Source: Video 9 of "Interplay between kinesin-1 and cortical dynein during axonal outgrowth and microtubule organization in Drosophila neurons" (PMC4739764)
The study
The authors ask how microtubule motors organise microtubules in the processes of cultured Drosophila neurons and S2 cells, using live markers of microtubule ends, RNAi and drugs that act on actin.

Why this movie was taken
Drosophila S2 cells expressing GFP-CAMSAP3 (white on black), which labels microtubule minus-ends, were plated in 10 µM Latrunculin B (LatB), which depolymerises actin filaments; the related figure gives 4 h in the drug. S2 cells grow thin processes in LatB. The drug was then washed out, allowing actin to reassemble, in control cells and in cells treated with dsRNA against dynein heavy chain (DHC RNAi). The file opens with a title card, and the clips appear to follow one another as single panels. The last frame is labelled 'LatB washout', 45 min; it is not certain from that label alone which condition it shows. Frame interval for this movie is not stated exactly (the methods give 1 or 5 min for CAMSAP3 imaging). Scale bar 10 µm.

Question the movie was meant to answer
Where are the microtubule minus-ends in the processes, and does their position change over time after LatB washout, with and without dynein?

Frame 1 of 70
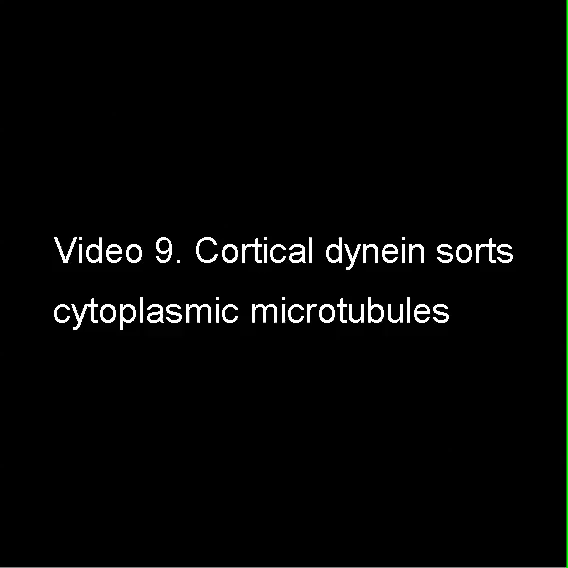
Each S2 cell carries a microtubule array whose minus-ends are capped by CAMSAP-family proteins, so GFP-CAMSAP3 reports where those ends lie, though not the full length of each filament. With actin filaments depolymerised by LatB, the cell's cortex resists less and microtubules can push out thin processes. In other work on S2 cells and young fly neurons, kinesin-1 drives this by sliding one microtubule along another with the minus-end leading, which would carry minus-ends toward process tips.

Dynein walks toward minus-ends. If it is held at the cortex, it should instead glide the microtubule with its plus-end leading. A microtubule with its minus-end at the tip would then be driven back to the cell body, while one with its plus-end outward would be pushed toward the tip. That anchoring probably needs actin, so LatB washout tests whether returning actin lets dynein clear minus-ends from the processes; DHC RNAi tests whether dynein is required.

No cell is visible yet: the frame is a title card stating the authors' conclusion, that cortical dynein sorts cytoplasmic microtubules. It gives no evidence of where minus-ends start, so the first cell images must set that baseline.

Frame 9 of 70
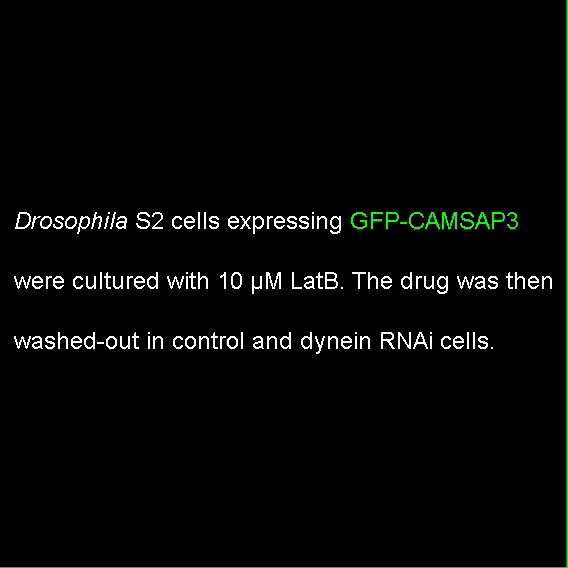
No cell has appeared yet, so the system's behaviour is still unseen: this card only sets out the experiment, S2 cells expressing GFP-CAMSAP3 grown in 10 µM LatB, with the drug then washed out in control and dynein RNAi cells.

The order of treatments matters for reading what follows. LatB binds actin monomers and its action is reversible, so after washout each cell should be able to rebuild filaments from the actin it already has, probably within minutes. The processes and their microtubules would already be in place by then, so each cell can serve as its own before-and-after comparison. RNAi, by contrast, depletes dynein over days, so those cells would have built their processes with little dynein from the start. A difference in minus-end position before washout would therefore point to dynein acting without actin filaments; a difference only afterwards would fit dynein needing a restored actin cortex.

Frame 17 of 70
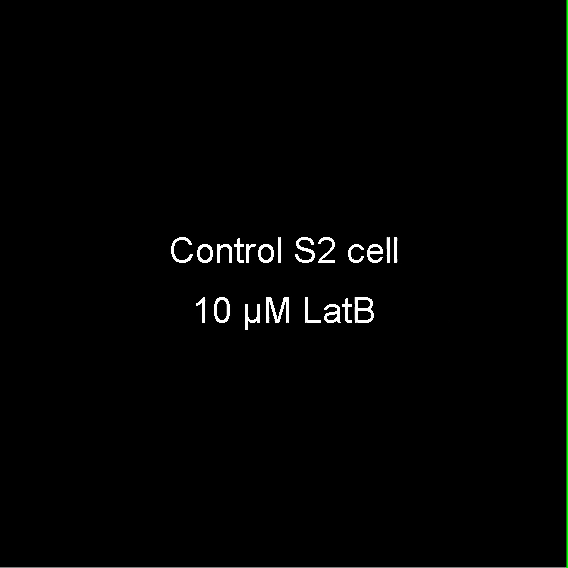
The control cell is still unseen; this card only announces that the coming clip shows it in 10 µM LatB, before washout. That cell should have its normal dynein but few actin filaments, so the clip will show where minus-ends settle when dynein is present but may lack a firm cortical anchor.

Interphase S2 cells are known to have little centrosome activity, so many of their microtubules are not tied to one organising centre and can be moved by motors. If kinesin-1 dominates the sliding here, CAMSAP3 should mark minus-ends along the processes and at their tips. If dynein can sort microtubules without actin, CAMSAP3 should instead be mostly confined to the cell body. CAMSAP3 spots within a process would place minus-ends there, but a still image could not tell whether they were slid in or formed locally.

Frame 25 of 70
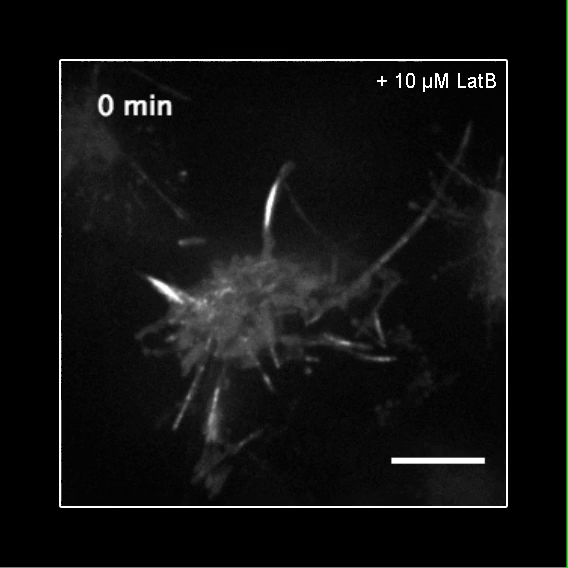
With its actin filaments depolymerised, the control cell holds many microtubule minus-ends out in its processes, even though it should have normal dynein. GFP-CAMSAP3 is most concentrated in several of these thin extensions, while the cell body shows mainly a dim, diffuse signal with fine texture. Because a process holds far less cytoplasm than the cell body, this brightness probably reflects CAMSAP3 bound to microtubules rather than free protein.

The pattern fits kinesin-1 pushing minus-ends outward while dynein, lacking a firm cortical anchor, fails to return them. Local nucleation or capture could give the same picture, and one time point shows no movement.

CAMSAP3 forms streaks up to about 5 µm long, not just caps at the tips: probably staggered minus-ends in a bundle, or CAMSAP3 coating lattice near each end. Loading is uneven, since the longest process is only faintly labelled. This is the baseline for washout.

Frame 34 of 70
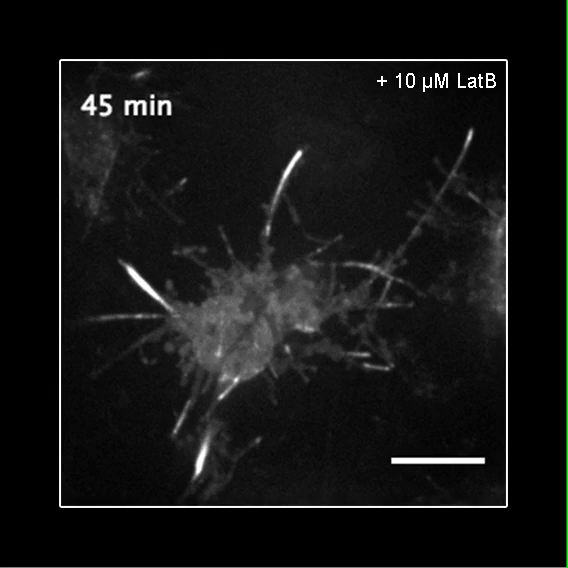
While actin stays depolymerised, the cell keeps its microtubule minus-ends out in the processes and pushes more of them outward, with no lasting clearance. In the upper process, the CAMSAP3 streak travels about 3 µm to the tip by 5 min and stays there as the process lengthens by about 3 µm between 20 and 35 min, as expected if microtubules push on it. The longest process gains a labelled tip by 5–10 min. Below the cell body, a compact bundle first seen at 5 min dims at 10 min, perhaps by leaving focus, then advances about 4 µm from 15 to 45 min.

The transport can reverse. In the left process, the bundle slips back about 4 µm to the cell edge by 10 min and leaves the dim process standing, so the microtubules probably moved within it; buckling or residual dynein could explain this. The bundle then moves out about 7 µm by 35 min and ends as a straight rod about 8 µm long, while a streak lying at the cell edge at 20 min becomes a thin labelled process beside it.

Coherent outward shifts favour minus-end-leading sliding, probably by kinesin-1, over local nucleation alone, though the motor is not seen. Time alone therefore does not empty the processes, which makes this the control for washout.

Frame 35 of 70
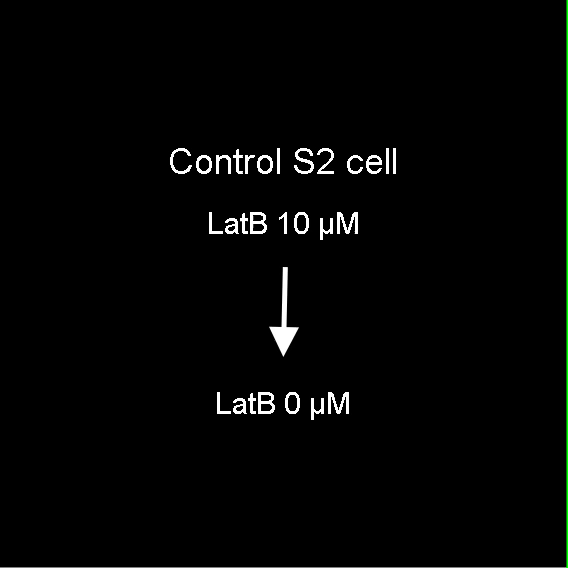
The control cell is about to have its actin restored, but this card shows no cell, so there is no response to report yet. It announces only that LatB goes from 10 µM to zero in a cell with normal dynein, and does not say whether it is the same cell as before.

Kinesin-1 should still be present after washout, so any clearing of minus-ends would mean an inward force now outweighs outward sliding. Three outcomes could look alike. If cortically anchored dynein does the work, CAMSAP3 streaks should travel toward the cell body while the processes remain. If the returning actin and myosin simply contract the cell, processes and streaks should shorten together. If CAMSAP3 detaches or the minus-ends depolymerise, streaks should fade in place. The preceding clip, where minus-ends stayed out for 45 min in the drug, is the comparison.

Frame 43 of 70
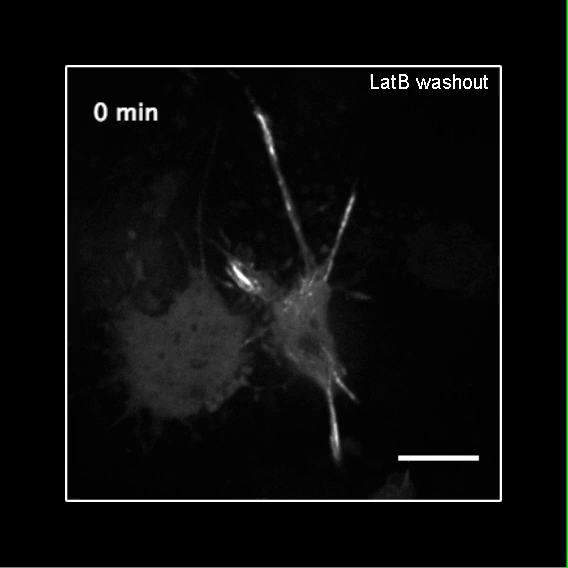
At the start of washout, this control cell still has many of its microtubule minus-ends out in its processes, so dynein has not cleared them while actin was depolymerised. GFP-CAMSAP3 lines a process roughly 20 µm long and is strongest in its outer part, with only a faint extension beyond. It also marks a shorter neighbouring process almost to its end, and is strongest toward the end of the longer lower process. This distal bias fits minus-end-leading sliding, probably by kinesin-1, though this single time point shows no movement.

Two other pools give reference points for the response: a dense bundle about 5 µm long in a stubby side process, and short streaks and spots in the cell body, mainly where the upper processes emerge. Those near the bases could be minus-ends on their way out, or ones that never left. The adjacent cell has mostly diffuse, dim signal, perhaps from low expression, so it says little about its minus-ends.

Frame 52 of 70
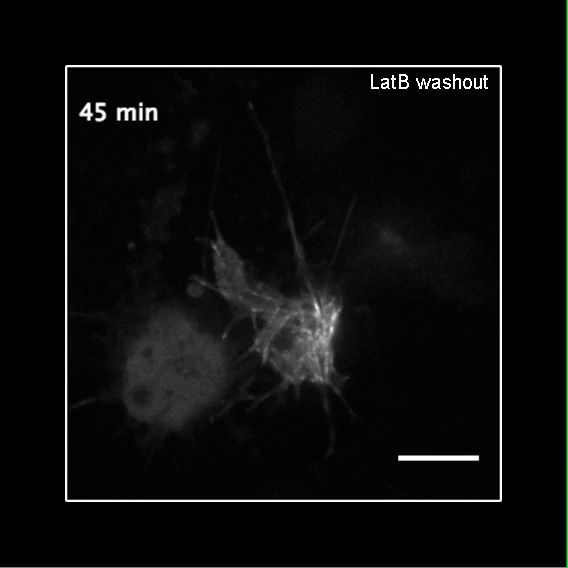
Once LatB is removed, the control cell clears most microtubule minus-ends from its long processes and gathers them in the cell body, reversing the outward bias seen in the drug. In the longest process the bright CAMSAP3 moves inward as a band: its outer edge lies about 20 µm from the body at 0 min, 14 µm at 5 min and 6 µm at 10 min, a rate above 1 µm/min, and a dense cluster lies just inside the body by 15–20 min. The short neighbouring process is nearly empty by 10 min, while the lower one empties mostly between 15 and 30 min.

The processes remain as thin, faint extensions of nearly their former length, so contraction alone cannot explain the loss. The body's CAMSAP3 signal rises by about 30% while the whole cell's falls only about 6%, which argues against simple fading, although some ends could form anew there. The best fit is dynein, anchored on rebuilt cortical actin, gliding microtubules inward with the plus-end leading and outpacing kinesin-1; the RNAi cell must test this.

Clearing is incomplete: a few streaks persist in short extensions and in the broad lobe that grows on one side from about 25 min, probably through renewed actin assembly. The adjacent cell draws in its spikes and its outline shrinks by roughly a sixth, which also fits actin recovery.

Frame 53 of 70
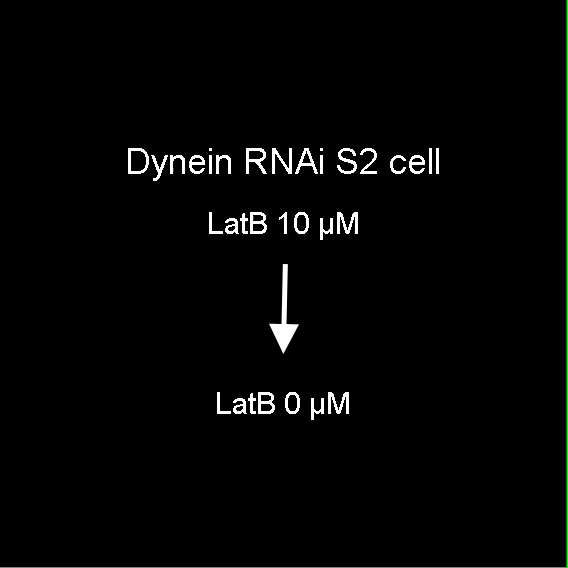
The next cell is depleted of dynein and will also have its actin restored, but only its title card is shown, so its response is still unseen. The control cell ended its washout with CAMSAP3 streaks packed in the body and only faint label in its long processes, and that is the outcome to compare.

This cell can separate dynein from actin itself. Rebuilt actin could move microtubules without dynein, because in other cells retrograde actin flow sweeps them inward. If minus-ends stay out while the cell visibly spreads or forms lobes, actin has probably recovered and dynein is the missing part. If they stay out with no such spreading, failed actin recovery remains possible. If they still clear, actin flow, another motor or leftover dynein could be responsible. RNAi rarely removes all of a protein, so slow or partial clearing would be ambiguous.

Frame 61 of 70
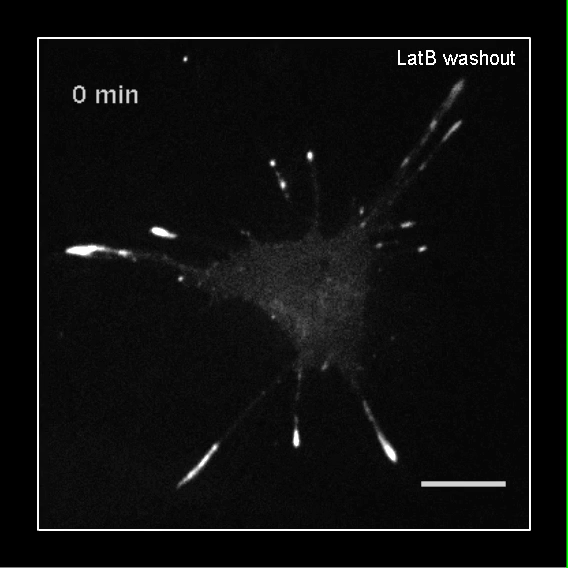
With dynein depleted and actin still only about to return, this cell holds its microtubule minus-ends at the far ends of its processes. GFP-CAMSAP3 forms bright caps or streaks, up to about 7 µm long, at the tips of nearly every process, while the shafts are faint and the body has diffuse signal with only a few small spots. Some labelled tips look detached, probably because their shafts carry too little CAMSAP3 to see.

This is what kinesin-1 sliding minus-end first would produce if little opposed it, so outward delivery does not appear to need normal dynein levels. The polarisation looks tighter than in the control cell at 0 min, which kept streaks in its body and along its shafts. Dynein may therefore retain some inward activity without actin filaments, but cell-to-cell variation or differing expression could also explain that. Beads along the paired long processes could be minus-ends in transit, though no movement is visible yet. With so few in the body, any return should be easy to detect.

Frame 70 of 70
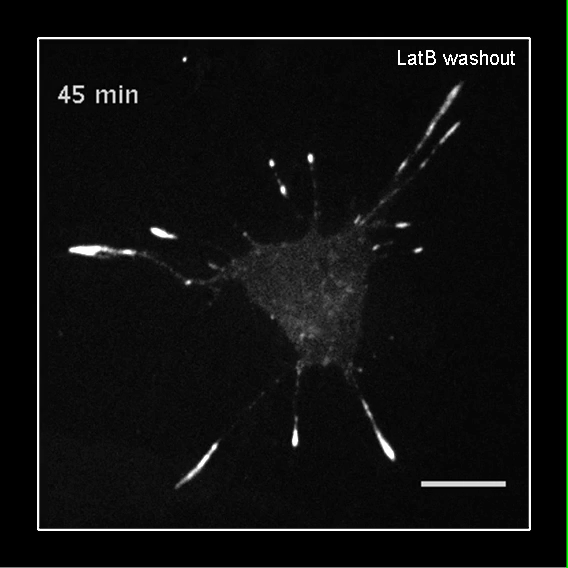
With dynein depleted, the cell keeps its microtubule minus-ends at the process tips for 45 min after LatB removal, whereas the control had cleared the outer part of its longest process by 10 min. Nearly every CAMSAP3 cap and streak stays bright and in place. Inner beads on two processes shift less than about 1 µm toward the body, and the body gains only slight speckling, with no dense cluster. The longest process instead gains CAMSAP3: its outer streak fills in and its signal rises by about 60% over 35 min, while most other caps change by about 10% or less. Outward delivery probably continues there, though a focus shift could contribute.

The cell is not inert: within about 15 min its body margin draws back several micrometres at the base of the long side process, leaving a thin, bent shaft whose tip barely moves. This probably reflects actomyosin contraction with the tip held by the substrate, and suggests actin is recovering, though no lobe forms and actin is unmarked.

Restored actin alone therefore seems insufficient; inward sorting needs dynein, best explained by cortical anchoring. Minus-ends jammed or stuck at the tips remain possible, and this is one cell.

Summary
S2 cells position microtubules through a contest between motors, read out here by GFP-CAMSAP3 on minus-ends. With actin depolymerised, the control cell keeps minus-ends in its processes for 45 min. One streak reaches a process tip by 5 min, and a bundle below the body advances about 4 µm between 15 and 45 min; another slips back about 4 µm before moving out again. The net outward movement fits sliding with the minus-end leading, which other work attributes to kinesin-1 (kinesin-1 sliding in S2 cells and fly neurons: PMC7021487).

After LatB washout, a control cell reverses this bias. In its longest process the CAMSAP3 band moves inward at more than 1 µm/min over the first 10 min, a dense cluster lies in the body by 15–20 min, and the lower process empties mostly over 15–30 min. The processes persist as faint extensions, so contraction alone does not explain the loss, and the cell's total signal falls only about 6%, so fading does not either.

The dynein-depleted cell starts washout with minus-ends at nearly every process tip and keeps them there at 45 min, although its body margin draws back. The best model is that rebuilt cortical actin anchors dynein, which glides microtubules inward with the plus-end leading and the minus-end trailing. Later work in fly neurons reports that Spindly anchors dynein to cortical actin in axons (cited in PMC8896832).

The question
In LatB, minus-ends lie in the processes, often toward the tips, in control cells (frames 25–34 and 43) and almost exclusively at the tips in the dynein RNAi cell (frame 61). After washout, the control cell moves most of them to its body, largely within 10–30 min (frames 43–52), while the RNAi cell keeps them at the tips for 45 min (frames 61–70; frame 70 follows the dynein RNAi card in frame 53).

The movie answers the positional question clearly for these cells. It supports the mechanism only partly: each condition has one main cell, and actin, dynein and kinesin-1 are unlabelled. The paper's Video 10 adds support: with LatB still present, recruiting the dynein adaptor BicD to the membrane draws a control cell's CAMSAP3 cap about 12 µm inward within 6 min, its process shortening with it, while the processes of a DHC RNAi cell stay extended. Membrane-held dynein therefore seems able to act without actin filaments.

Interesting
1. The RNAi cell concentrates minus-ends at its tips more tightly before washout than the control does. Dynein may keep some inward activity without actin filaments, and the bundle that slipped back in LatB would fit that. Confidence is low, because expression and cell-to-cell variation could explain it, and the control cell in Video 10 also has tight tip caps. Test: score tip-to-body CAMSAP3 ratios in many LatB-treated control and DHC RNAi cells, matched for expression.

2. Control processes keep nearly their former length after losing most minus-ends. Microtubules with plus-ends outward, or new actin, may support them. Persistence is clear; its cause is a guess. Test: image EB1 comets with labelled tubulin and actin during washout, then depolymerise microtubules.

3. CAMSAP3 forms streaks up to about 8 µm long. These could be staggered minus-ends in a bundle, or CAMSAP3 coating lattice, perhaps stabilising it or reflecting overexpression; CAMSAP3 is known to decorate and stabilise growing minus-ends (PMC10940162). The streaks are certain; their structure is not. Test: correlative electron tomography, plus endogenously tagged Patronin, the fly CAMSAP.

